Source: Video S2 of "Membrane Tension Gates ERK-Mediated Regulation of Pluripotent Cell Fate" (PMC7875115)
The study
The authors use mouse embryonic stem cells (ESCs), which change shape as they leave the naive pluripotent state, to ask how the mechanics of the cell surface, signalling and cell fate are related. Apparent plasma membrane tension is one of the properties they measure.

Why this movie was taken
It illustrates the tether pulling assay. A concanavalin-A coated latex bead (1.9 µm diameter) held in an optical trap (1064 nm laser, 100x oil objective) is used to pull on the membrane of an ESC; the force on the bead, worked out from its position relative to the trap, is the readout of membrane tension. Single bright-field panel, no fluorescent marker. The red target was added afterwards and marks the centre of the laser trap. One frame per second; the printed clock (min:s) runs from 00:00 to 05:24. No scale bar. The caption does not give the exact cell line, the culture condition or whether the cell is naive or differentiating.

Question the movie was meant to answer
How do the bead and the cell surface behave, relative to the trap centre, during a tether pulling measurement?

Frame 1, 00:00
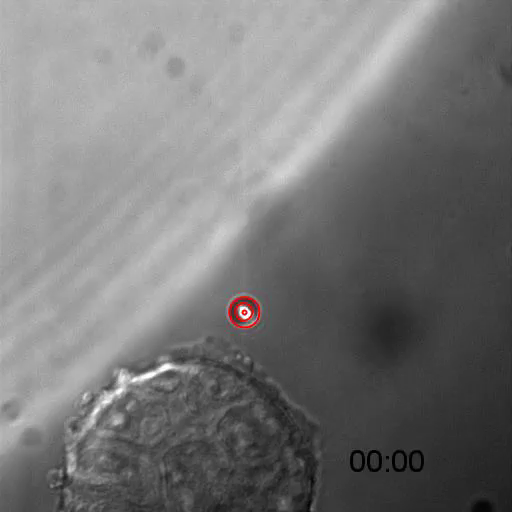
The system is the surface of a mouse embryonic stem cell: a lipid bilayer pinned to the underlying actin cortex by linker proteins such as the ERMs. Concanavalin A on the bead binds mannose-rich glycans on surface glycoproteins, so a brief touch should let the bead stick. Pulling away should then draw out a thin membrane tube, or tether. Work in other cells shows that the force holding such a tether reflects in-plane membrane tension, membrane-cortex attachment and bending stiffness, hence "apparent" membrane tension. The trap acts like a weak spring, so a pull by the cell would show as the bead shifting off the trap centre toward the cell.

At present the cell is probably not yet loaded. The bead sits centred on the target, with a clear gap of roughly 1.3 µm between it and the nearest surface knobs and no visible tether, so this looks like the zero-force reference. A tether could be too thin to see, but the centred bead argues against appreciable pull. Scaled by the bead, the rounded mass is about 15 µm across. Curved contours inside it could be nuclear envelopes or borders between adjoining cells, so it may be one cell or a compact group. Facing the bead, its margin carries a few small knobs and a short dark rod under 1 µm long, perhaps blebs or microvilli, which may hold spare membrane. Nothing here reveals whether it is naive or differentiating.

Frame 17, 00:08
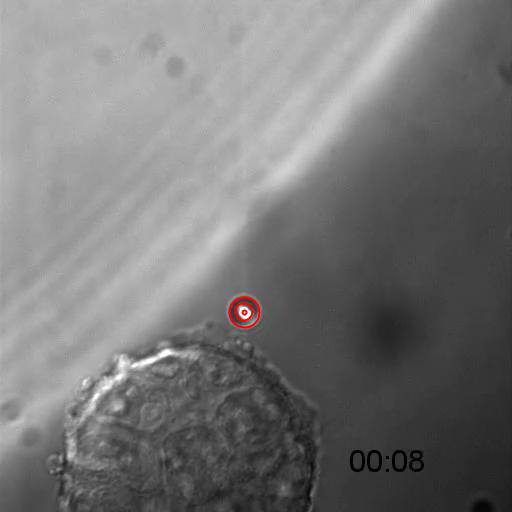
The cell is being brought to the bead and is not yet being pulled on. For about the first four seconds it barely moves. It then shifts as a rigid body toward the trap by roughly 0.8 µm (scaled by the bead), with its internal granules, margin and surface knobs moving together. About 0.2 µm/s with no change of shape is far too fast and uniform for crawling or protrusion, so the stage is almost certainly carrying the cell.

The gap to the nearest knobs has roughly halved, to well under a micrometre, and the bead remains centred. This means no measurable push or pull, which supports the earlier zero-force reading. The knobs now face the bead and will probably be the first surface to meet the concanavalin A. Microvilli too fine to resolve could already be touching, but any such contact bears no visible load. The knobs keep their arrangement, so the cell shows no visible response to the bead's approach.

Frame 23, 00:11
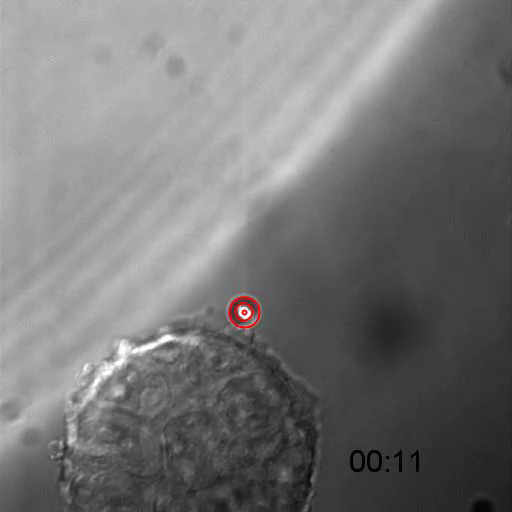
The cell's surface has now reached the bead, so the concanavalin A can probably begin binding mannose-rich glycoproteins. The cell advances another 0.8 µm or so, speeding up from about 0.2 to nearly 0.4 µm/s. Its granules, cortex and surface knobs again travel together, so the stage still appears to be carrying it. The knobs now abut the bead's near edge, while the main cell margin remains behind them.

The bead stays centred, so this first contact produces no visible push. The knobs are probably soft enough to yield under little force, or they may lie slightly above or below the bead's equator and overlap it only in projection. The target ring hides the bead's rim, so bright field cannot distinguish adhesion from near contact. Adhesion will show only if membrane follows the bead on retraction. No tether is visible yet, so there is no tension readout.

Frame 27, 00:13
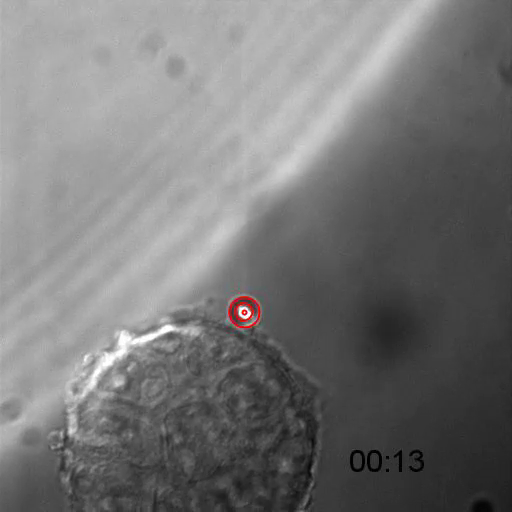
The cell is now pressed closer against the bead, bringing more membrane within reach of the concanavalin A. Its granules and margin move together by about 0.4 µm in the first second, then by about 0.2 µm in the next, so the stage has slowed but is still advancing. Resistance from the cell is a poor explanation for the slowing, because a stiff contact should have pushed the bead off centre first.

The knobs beneath the bead are now largely lost under its edge, and the main margin lies almost against it. The knobs may be folding or flattening as the cortex comes up behind them, or the bead may simply overlap them in projection. The bead stays centred, so any compressive force is too small to see sideways, though contact above or below its equator could load it mainly along the optical axis. Adhesion remains untested, and no tether is visible.

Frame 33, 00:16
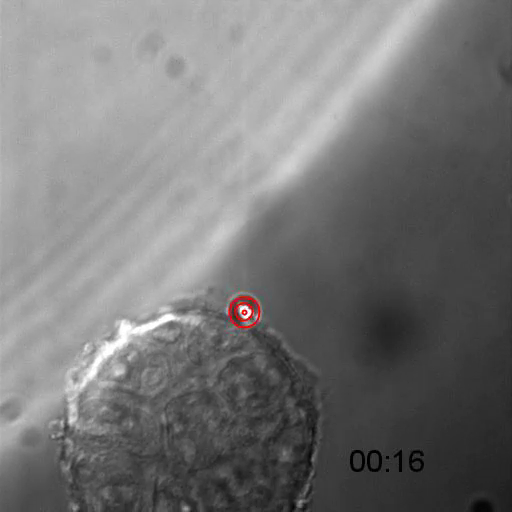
The cell is being pushed further onto the bead, which enlarges the surface that concanavalin A can bind. The approach carries the cell another 0.6 µm or so, at about 0.2 µm/s and slightly faster toward the end. Granules, cortex and surface knobs still move together, so the stage remains the likely driver.

The main margin now runs beneath the bead's near side. Either the bead is denting the membrane and cortex, or it lies slightly above or below the margin and overlaps it in projection; bright field cannot separate these. In the last second the bead's outer rim steps about 0.1 µm off the target, away from the cell. This is probably the first sign of the cortex resisting compression, although light refracted by the overlapping margin could mimic it. It would be a contact force and not a tension reading, since no tether is visible.

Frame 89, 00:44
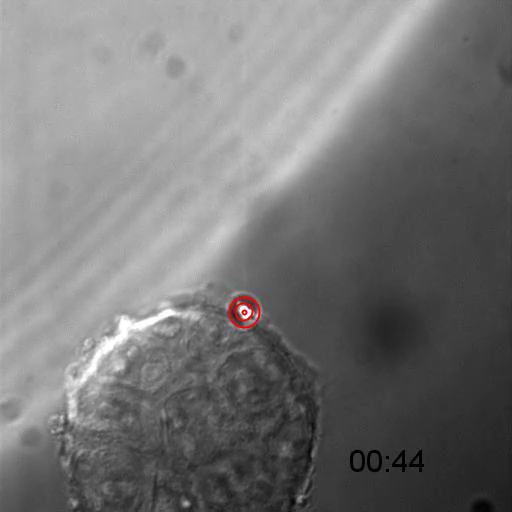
The cell is now held against the bead, giving concanavalin A time to collect bonds with surface glycoproteins. The last of the approach, a shift of about 0.2 µm shared by knobs, cortex and granules, is over by about 00:20. The cell then stays essentially in place for some 24 seconds.

The bead's rim still sits slightly beyond the target on the side away from the cell, by roughly 0.1 µm. Because the offset persists, mild outward push from the compressed surface is more believable, although light refracted by the overlapping margin could mimic it. Cortical actin in other cells turns over within tens of seconds, so it could relax such a load, but no clear return of the bead is resolved. The membrane forms no visible cup around the bead, and nearby knobs persist, so there is no sign of engulfment or blebbing. Adhesion remains untested until retraction.

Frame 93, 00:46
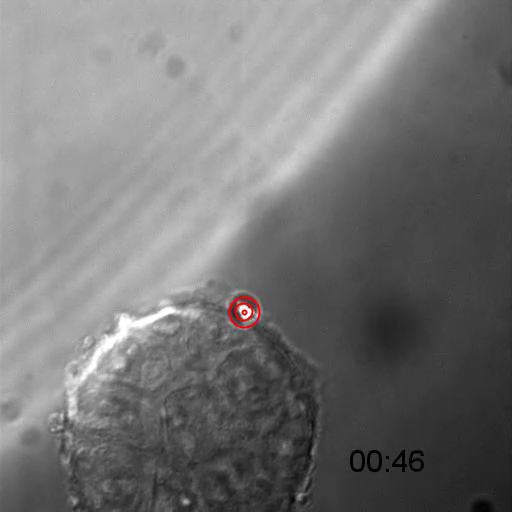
The cell is being pressed slightly further onto the bead within the contact hold, and the membrane is not yet being drawn into a tether. Its surface knobs, cortex and granules shift together by roughly 0.1 µm along the direction of approach, at a steady pace over the two seconds. Such a small shared shift fits a stage step better than protrusion, which would reshape the margin.

The bead's outer rim moves with this step, by about 0.03-0.05 µm further off the target and away from the cell. A cortex carried against the bead would give that direction of shift, whereas a loaded tether would pull the bead toward the cell. The matching time supports a real contact force, though refraction by the advancing margin could contribute. Adhesion remains untested.

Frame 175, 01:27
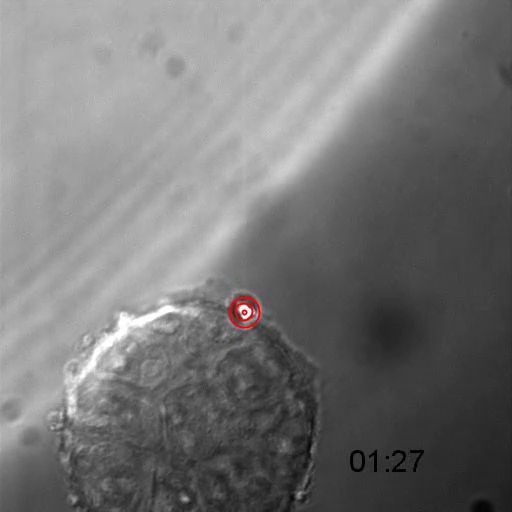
The cell remains pressed against the bead for another 41 seconds or so, after creeping about 0.1 µm further onto it, mostly in the first few seconds. The margin, surface knobs and larger internal contours then keep their positions, while the finer granular texture varies slightly, probably through organelle movement or small focus changes.

The bead keeps its slight offset of about 0.15 µm away from the cell, with no progressive return to the trap centre. If that offset is a real contact force, the cortex is sustaining a small load without resolvable relaxation; a refraction bias at the overlapping margin would look equally steady. The longer contact gives concanavalin A more opportunity to bind surface glycoproteins, but bond formation is invisible here. The membrane neither visibly wraps the bead nor blebs around it, and no tether has formed, so there is still no tension reading.

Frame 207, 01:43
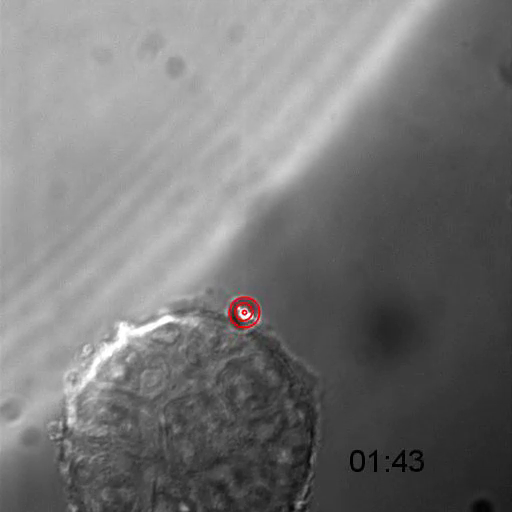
The hold lasts until about 01:34, then the cell is drawn back from the bead, beginning the retraction that tests adhesion. Surface knobs, margin and internal contours retreat together by about 0.6 µm, slowly at first and at nearly 0.1 µm/s by the end, reversing the approach. This shared displacement again points to stage motion rather than contraction, which would reshape the cell.

The bead does not travel with the cell surface but loses its outward offset, reaching the trap centre at about 01:41, and its rim now shows at most barely on the cell side of the target. Release of a compressed cortex could explain its return, which makes the earlier contact force more believable, although removing the margin from behind the bead would also reduce refraction bias. Any shift past centre would mean that concanavalin A bonds are starting to pull it, but that shift is barely resolvable. The margin still lies close beside the bead and no tether is visible, so adhesion is suggested but not proven, and there is still no tension reading.

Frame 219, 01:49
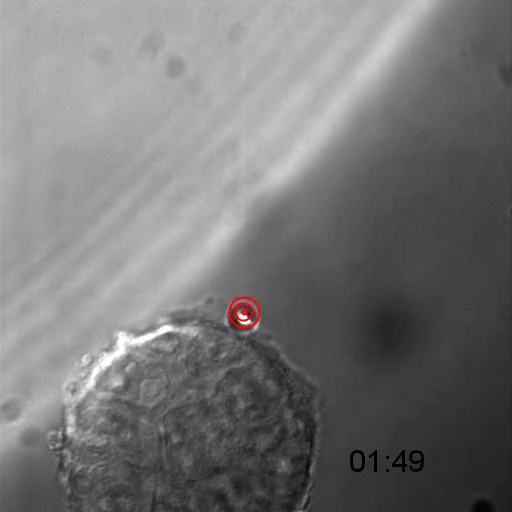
The cell surface is now pulling on the bead, the first convincing sign that concanavalin A has bonded to its glycoproteins. The stage keeps drawing the cell back, with margin, knobs and internal contours retreating together by about 0.5 µm in six seconds. The bead follows part of the way. Its rim and bright core move progressively off the target toward the cell, most clearly from about 01:46, and end roughly 0.2-0.3 µm from the trap centre. Recovery from compression would stop at the centre, so adhesion is the better explanation, although refraction at the nearby margin could bias the exact size of the shift.

The bead moves less than the cell, so the contact is probably stretching or the bead rolling on it. The margin still abuts the bead and no tether is resolved. In other cells, force typically climbs before membrane separates from the cortex and a tube forms. This load therefore probably includes cortical elasticity and is not yet a tether-force reading.

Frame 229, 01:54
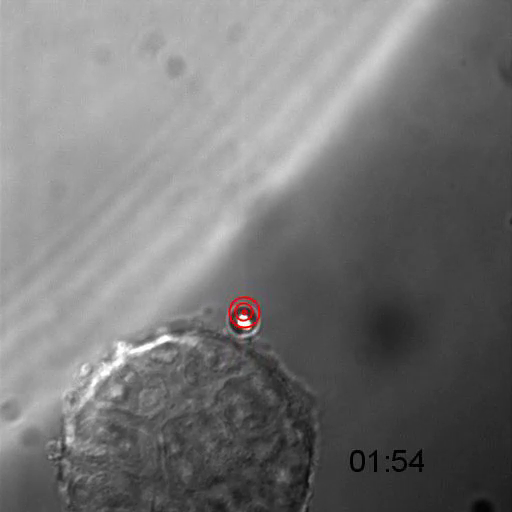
The bond between bead and cell surface is holding as the load on it rises. The stage draws the cell back by another 0.6 µm or so over five seconds, with margin, surface knobs and internal contours again moving together. The bead follows by only about a quarter of that, so it now sits about 0.4 µm from the trap centre toward the cell. If the trap acts as a spring, the cell's pull is still growing, with no sudden recoil yet that would mark a bond breaking or membrane peeling off the cortex.

The bead's near rim is starting to clear the main margin, and a small dark spot lies between them. It sits where a short rod stood on the surface before contact, so it is probably that projection coming back into view and not a newly drawn neck. Because the bead lags well behind the cell, the connection is lengthening while its load climbs, as stretching membrane and cortex would. Tether formation would more likely bring a drop in force, and none is visible yet.

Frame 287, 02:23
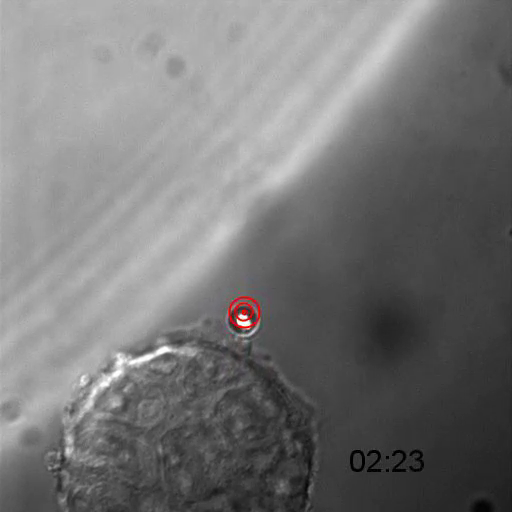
The cell surface has probably given way beneath the bead, so its pull has peaked and dropped. The load rises until about 01:55, with the bead nearly 0.5 µm from the trap centre. The bead then springs back by about 0.07 µm within two seconds as the stage stops, and eases another 0.09 µm by 02:16. In other cells such a peak and sharp fall is attributed to local detachment of membrane from cortex (PMC9887938), which fits here, though slipping bonds or a stretched projection could also shed load.

From about 02:18 the stage takes the cell back another 0.3-0.4 µm, and the bead is drawn about 0.08 µm further toward it. The concanavalin A bond is therefore holding, and the connection still resists extension.

The dark stalk between bead and margin is not newly drawn out. It matches in place and length the rod that stood on this surface before contact, now uncovered as the bead withdraws. The load-bearing link may be anchored there or nearby, but it is not resolved.

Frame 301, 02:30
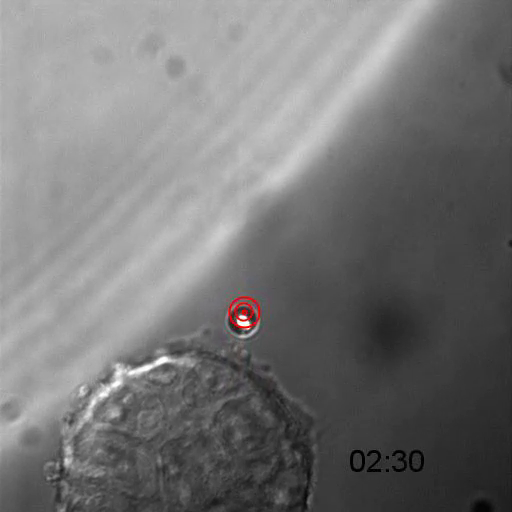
The connection is now probably a true membrane tether, too thin to resolve. The stage withdraws the cell by another 0.6-0.7 µm, mostly between about 02:23 and 02:28, and a clear gap of about 0.5 µm opens between the bead and the surface knobs. The knobs and the short dark rod beside them reappear in the arrangement they had before contact, so they have not visibly been drawn out.

The bead remains about 0.4 µm off the trap centre toward the cell, roughly 0.06 µm further than before. If the bond had broken, the trap would have recentred the bead almost at once, and with the margin now farther away, refraction is a weaker explanation. The load grows only slightly while the cell moves ten times as far, as expected if membrane flows into a lengthening tube from the surrounding bilayer, folds or microvilli. The slight rise probably includes friction from that flow, so this is not yet a static tether force. Several thin tethers would look the same.

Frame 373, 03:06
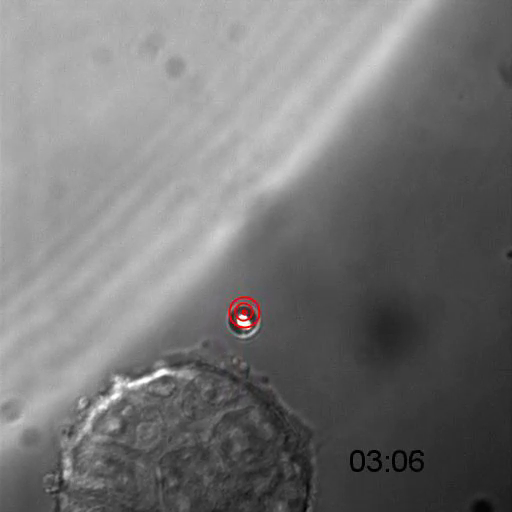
The membrane tether, still too thin to resolve, is relaxing while its length is held and then being loaded again. For nearly 30 seconds the stage barely moves the cell, and the bead drifts smoothly back by about 0.1 µm, from roughly 0.43 to 0.34 µm off the trap centre. With a linear trap that is about a fifth of the load. Membrane continuing to flow into the tube after the pull, or rearranging cortical linkers, could produce this slow decay. The bead does not recentre or jump, so the tether persists and the remaining load approaches its static force.

Between about 02:59 and 03:06 the stage takes the cell back another 0.6 µm, with margin, knobs and internal contours moving together. The gap from knobs to bead widens to about 1 µm, and the bead is pulled out again by about 0.08 µm. A response this much smaller than the extension still fits a fluid tube fed from a surface reservoir, with added resistance while membrane moves. The knobs barely change shape, so they do not visibly supply that membrane, and the number of tethers remains unknown.

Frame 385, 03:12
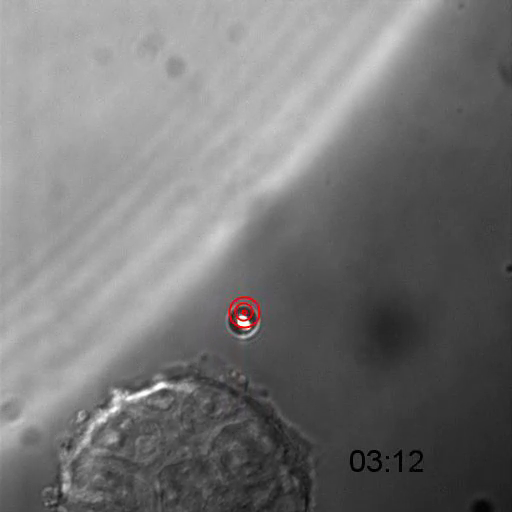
The tether is probably lengthening at nearly constant force, as expected if membrane flows into a fluid tube almost as fast as the pull extends it. The stage takes the cell back at 0.1-0.2 µm/s, slowing briefly around 03:09 and quickening again at the end. Margin, knobs and internal contours move together by about 0.7-0.8 µm, widening the space between knobs and bead from about 1 µm to nearly 2 µm.

Over the same time the bead shifts only about 0.02-0.03 µm further toward the cell, from an offset of roughly 0.45 µm. The rise seen at the start of this pull has therefore levelled off. An elastic link stretched this far should have pulled the bead much farther out, and a broken one would have let it recentre. In other cells, pulling raises tether force through viscous drag and membrane-cortex friction, so the levelling may mark a balance between inflow and extension.

The tether itself is not resolved: a very faint line in register with the bead also appears on its far side, as glare from the bead would. The membrane's source remains hidden, since no knob visibly shrinks.

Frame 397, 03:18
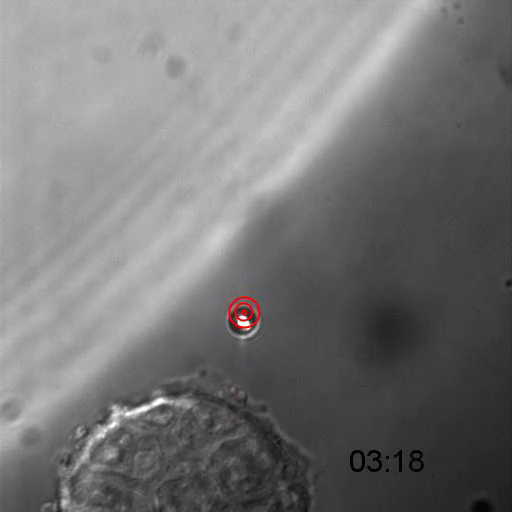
The cell is probably feeding more membrane into the tether while its pull on the bead stays almost the same. The stage withdraws it another 0.9 µm, at nearly 0.2 µm/s at first and closer to 0.1 µm/s later, with margin, knobs and internal contours moving together. The space between knobs and bead grows from nearly 2 µm to about 2.7 µm, yet the bead moves only about 0.01 µm further out, from an offset of roughly 0.45 µm. For a fluid tube with enough membrane to draw on, theory predicts a static force set by tension and bending stiffness, not by length. Because the cell is still moving, this level probably includes some friction as well.

The faint line in register with the bead is not reliable evidence of the tether, because it is equally visible on the trap's far side. If the tether's radius is 50-100 nm, as in other cells, this extension needs only about 0.3-0.6 µm² of membrane, which could explain why no knob visibly shrinks.

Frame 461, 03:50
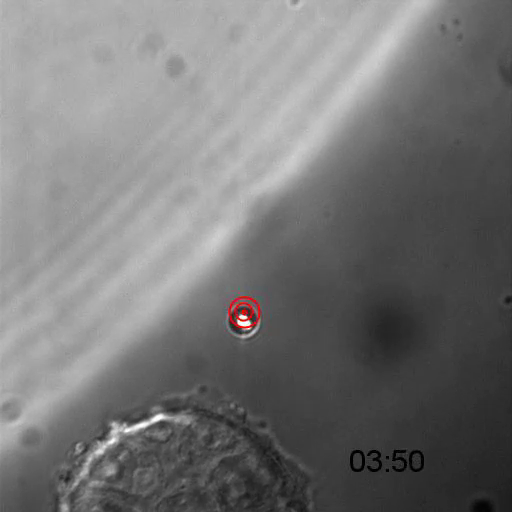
The tether is relaxing toward a static balance, then being loaded again. The stage draws the cell back by about 0.6 µm within the first six seconds. It then holds it for roughly 20 seconds and withdraws it another 0.3 µm by 03:50. Knobs, margin and internal contours move together throughout, and the space between knobs and bead reaches about 3.5 µm.

The bead eases back by about 0.05 µm once the cell slows and stops, from roughly 0.46 to 0.41 µm off the trap centre, and moves out again by about 0.02 µm as the last withdrawal begins. So around a tenth of the load depended on recent pulling, as expected if lipid flow or membrane-cortex friction adds to tether force while membrane moves. The decay is still continuing when the pull resumes, so even the end of the hold is an upper estimate of the static tether force.

The tether is not visible, but the bead has not snapped back to centre, so it is probably intact. No knob visibly shrinks or is drawn out.

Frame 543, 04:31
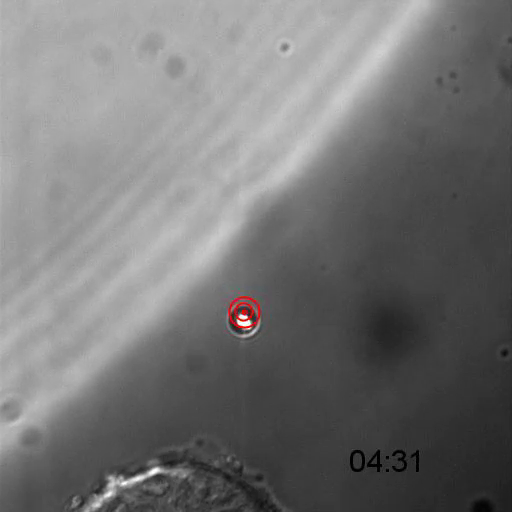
The tether has roughly doubled in length with little change in the cell's pull, and it is now relaxing. The stage carries margin, knobs and internal contours back by about 3 µm between 03:50 and roughly 04:04, at about 0.2 µm/s, then holds them for some 27 seconds. The space between knobs and bead is now roughly 7 µm.

The bead is drawn out by only about 0.04 µm during this pull, reaching about 0.47 µm near 03:58, and then eases to about 0.41 µm by 04:31. A 3 µm extension for so small a change is strong evidence for a fluid tube fed by surface membrane. The decline once motion stops fits fading friction or membrane still flowing in from farther away. At 50-100 nm radius, the added length needs only about 1-2 µm² of membrane.

The tether itself remains unresolved, so a single tube and a tight bundle would look the same. In other cells actin can enter tethers and pull, but no such growing load appears here.

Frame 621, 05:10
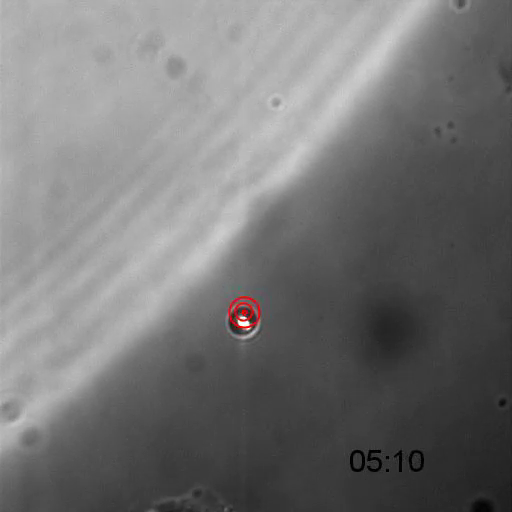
The tether is being drawn out at its fastest pace so far, and the cell's pull on the bead is rising again. Until about 05:01 the cell is held and the bead keeps easing toward the trap centre, to about 0.37 µm, so the load is still declining slowly after almost a minute at fixed length. This is the best approach to a static tether force in the recording so far. The stage then withdraws the cell, mostly between about 05:04 and 05:10 at 0.4-0.5 µm/s, lengthening the tether by roughly 3 µm to about 10 µm.

With this pull the bead moves about 0.1 µm further from the trap centre, to nearly 0.5 µm. Water drag on the bead is far too small at this speed, so the rise fits added resistance from lipid flow and from membrane sliding past cortical anchors. A dwindling membrane reservoir could also raise force, but loads added by earlier pulls faded during holds, which favours a rate-dependent resistance.

The off-centre bead shows that the tether is very likely intact, although it is not resolved. Most of the cell has left view, so its surface can no longer show where the membrane comes from.

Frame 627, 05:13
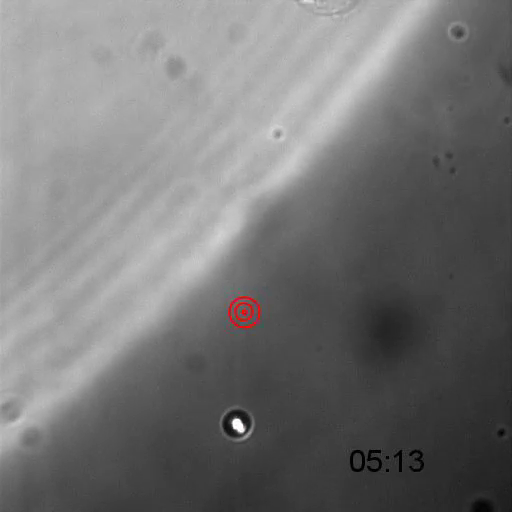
The tether is probably reeling the bead back toward the cell now that the trap no longer holds it, the most direct evidence yet that it was intact and under tension. Within a second after 05:10 the bead leaves the trap, and by 05:13 it lies about 6.5 µm from the centre on the cell's side. Stage motion accounts for only about 1.7 µm of this, judged from specks in the chamber, so the bead and cell close by roughly 4 µm.

The closing slows from about 2 to 0.9 µm/s. Water drag on such a bead would be only hundredths of a piconewton, so a typical tether force of tens of piconewtons would pull it far faster. Lipid returning past membrane-bound proteins and cortical anchors probably limits recoil.

The trap was probably switched off or blocked: the load just before release was barely above levels it had already held at 01:55 and 03:58. Escape under the rising pull remains possible. The bead's position no longer reports force, and the cell is out of view.

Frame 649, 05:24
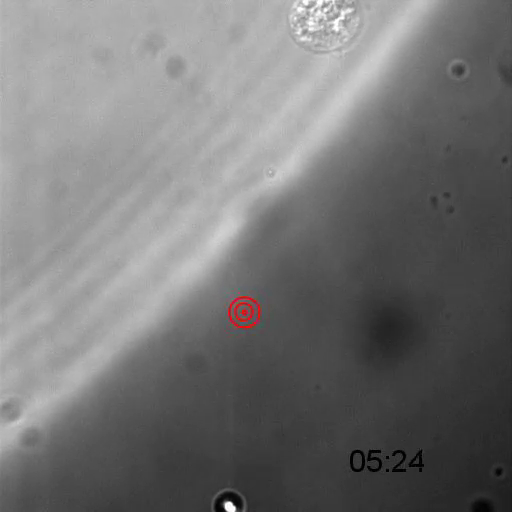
The tether is probably still drawing the bead home, but its recoil is dying away. Judged against specks in the chamber, the bead travels another 2.4 µm or so toward the cell, slowing from about 0.5 to 0.1 µm/s. The stage stops near 05:18, yet the bead advances roughly 0.8 µm more. Neither stage motion nor steady flow explains that, since nearby specks have halted.

The bond therefore appears to have held after the trap lost the bead. Recoil since release totals about 6.5 µm of the roughly 10 µm tether, so membrane has probably returned to the cell surface. The slowing suggests falling tension as the tube shortens, or growing resistance from proteins and cortical anchors, though bead drag against the coverslip could contribute.

A faint streak follows the bead on its trap side, where no tether should run, so such streaks come from the bead's image; the case for the tether rests on the mechanics.

